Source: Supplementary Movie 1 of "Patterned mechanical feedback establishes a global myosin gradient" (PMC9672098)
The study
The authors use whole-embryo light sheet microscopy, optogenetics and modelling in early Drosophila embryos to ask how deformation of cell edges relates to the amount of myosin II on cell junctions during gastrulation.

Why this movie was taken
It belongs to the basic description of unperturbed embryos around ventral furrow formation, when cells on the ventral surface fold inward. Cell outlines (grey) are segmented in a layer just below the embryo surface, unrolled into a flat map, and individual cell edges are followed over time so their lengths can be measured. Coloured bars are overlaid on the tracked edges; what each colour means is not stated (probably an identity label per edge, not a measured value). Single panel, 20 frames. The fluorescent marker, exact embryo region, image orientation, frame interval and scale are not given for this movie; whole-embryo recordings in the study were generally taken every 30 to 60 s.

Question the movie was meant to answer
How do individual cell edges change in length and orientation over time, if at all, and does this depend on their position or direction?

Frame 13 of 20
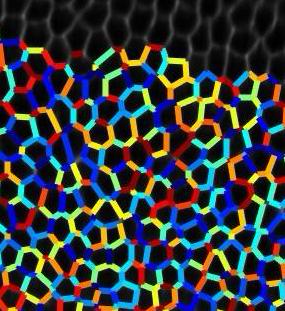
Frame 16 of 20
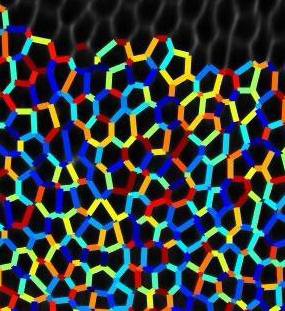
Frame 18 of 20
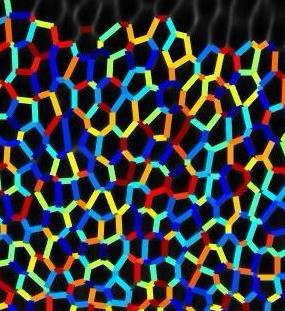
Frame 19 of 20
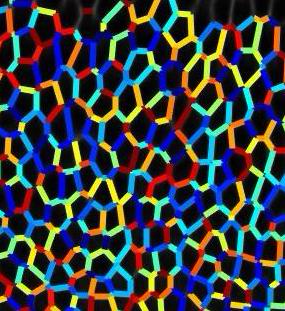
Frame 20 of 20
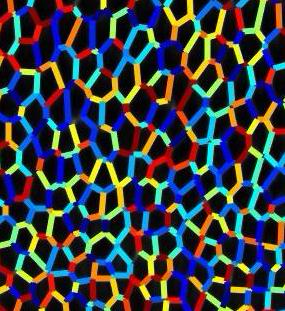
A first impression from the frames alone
Short edges lying along the stretch axis collapse to four-way vertices while the tissue lengthens along that axis. Seen: most pull-aligned edges lengthen, but two short ones shrink to near points around frames 16 to 18 and remain four-way through frames 19 to 20. Passive uniform stretch should lengthen an edge on this axis, so these run against the tissue strain. Established: in germband extension, myosin-rich edges between anterior and posterior neighbours shorten, and these lie along the dorsoventral axis. Inference: if the untracked band lies toward the ventral side, these could be the first active junctions working against mesoderm pull. The failure to resolve could then reflect that pull opposing completion. Alternatives are a mechanical instability of already short edges, or a slice-level shift.

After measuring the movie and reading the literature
A few cell edges shrink while tissue stretches
While the fly embryo's side tissue is stretched toward the folding belly, about 12 of 363 followed cell edges shrink nearly to points instead of lengthening; this single movie cannot tell whether they are the first active cell rearrangements or sporadic loss of already short edges.

First, what is missing: the claim needs myosin on the same edges, twist or snail embryos, and a view at the adherens junctions. None can be had from this movie, and the paper has no other. The orientation test could be run, and its answer is mixed.

As the mesoderm folds in, the neighbouring ectoderm is drawn ventrally. Ventral is at the top (Fig. S2 legend), and the movie matches Fig. S2A', one frame per minute. I followed cells and compared each edge with the deformation of its neighbours. The tissue lengthens 1.27-fold along DV by frame 20 with almost no AP change (145 cells). Median edges follow: DV 1.23 (predicted 1.24), oblique 1.13 (1.12), AP 0.97 (1.02), so the method recovers a stretch one can see.

Of two crosses, one is a real shrinking edge. Edge 110-124 falls from 12 px to 4-6 px where about 14 was expected, and its four cells still meet at a point in frame 20. But it lies near 45 degrees, was short from the start, and shrank slowly. The other was four-way from frame 1. Three DV edges, 133-140, 109-112 and 177-184, are better examples than the named one.

Are such edges preferentially DV? By absolute near-collapse, no: 12 of 363 edges, with DV 5/128, oblique 2/123, AP 5/112; and 5/363 meet the same criterion at frames 6-8, before much stretch, so part is noise. Relative to expected strain, perhaps: 8/128 DV against 4/235 other edges fall more than 0.5 short (p = 0.03, uncorrected), or 8/128 against 6/235 below 0.6 of prediction (p = 0.09). This residual measure favours DV edges partly by construction. One embryo cannot decide between sporadic loss of short edges and a small polarised set.

That the pull blocks resolution is untested: one cross is seen for about three frames before the movie ends, while vertices of four or more cells are said to last up to 15-40 min in this process.

The source paper uses the movie for elongation of DV edges. None of its five main figures plots individual collapses, and Fig. S2A' shows the cross without remark. The biology was tested later with myosin and twist mutants: the pull does not significantly alter proportional shrinkage or T1 frequency but slows early growth of new junctions (PMC11081494). Whole-embryo tracking found few collapses during furrow invagination (PMC11658770). What remains new is the identity of a few edges in one embryo. Low interest.

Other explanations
1. Early polarised active T1s shortening DV junctions against mesoderm pull (about 35 percent for a minority of edges). For: the DV deficits above and three clear DV collapses; T1 swaps are known to rise from GBE onset while the pull continues (PMC11081494). Against: 5/128 vs 5/112 near-collapses for DV and AP; the named edge lies at 45 degrees. The decisive test, myosin on the same edges and twist or snail embryos, cannot be run here.
2. Pull blocks resolution of the cross. Untested: 1 cross, four-way for about 3 frames (about 3 min at the Fig. S2 interval), then the movie ends. Vertices of four or more cells are said to last up to 15-40 min in Drosophila axis elongation (PMC11500814). Slower early growth of new junctions in wild type than twist is published, so the idea is plausible.
3. Overlay, segmentation or slice artefact (about 10 percent for edge 110-124; about as many as 5 of the 12 hits by the frames 6-8 control). The segmented layer lies about 5 um below the surface of interest, so edges may be open at adherens junctions; not testable here. Against for 110-124: gradual trend over 20 frames.

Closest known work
Nearest: PMC11081494 (Lye et al. 2024, opened). Same: DV stretch of ectoderm by mesoderm from about -10 to +7 min around GBE onset, junction shortening and T1s tested with myosin and twist mutants. Result: no significant effect of the pull on proportional shrinkage or T1 frequency; slower early growth of new junctions in wild type. Left as new here: only the identity of a few individual edges shrinking while net stretch still rises, in one embryo.
PMC11658770 (opened): few interface collapses during furrow invagination; events before 12 min excluded from its analysis; active and passive T1s separated by tension.
PMC11756375 (opened): oblique interfaces rotate to vertical and contract; edge 110-124 stays near 45 degrees to frame 18 and is 31-34 degrees in 19-20, when too short to measure angle well.
PMC11500814 (opened): stalled four-fold vertices, model and citations.
PMC6037471, PMC4775222: search results only, not opened.

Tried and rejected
Two collapsing crosses: 1 of 2 held. My own first reading, no orientation bias at all: holds for absolute near-collapse (5/128, 2/123, 5/112) but weakened by the affine-relative counts (8/128 vs 4/235), so dropped as a firm claim. General sub-affine shrinkage of DV edges: none, median residual 0.00. Hits 163-179 and 179-190 removed as segmentation or tracking errors (for 179-190 inferred from the shared cell and step, not viewed). Four automatic new contacts not relied on, as two appear abruptly and none was checked by eye. Search for Stern et al. 2022 failed; the id tried was unrelated.

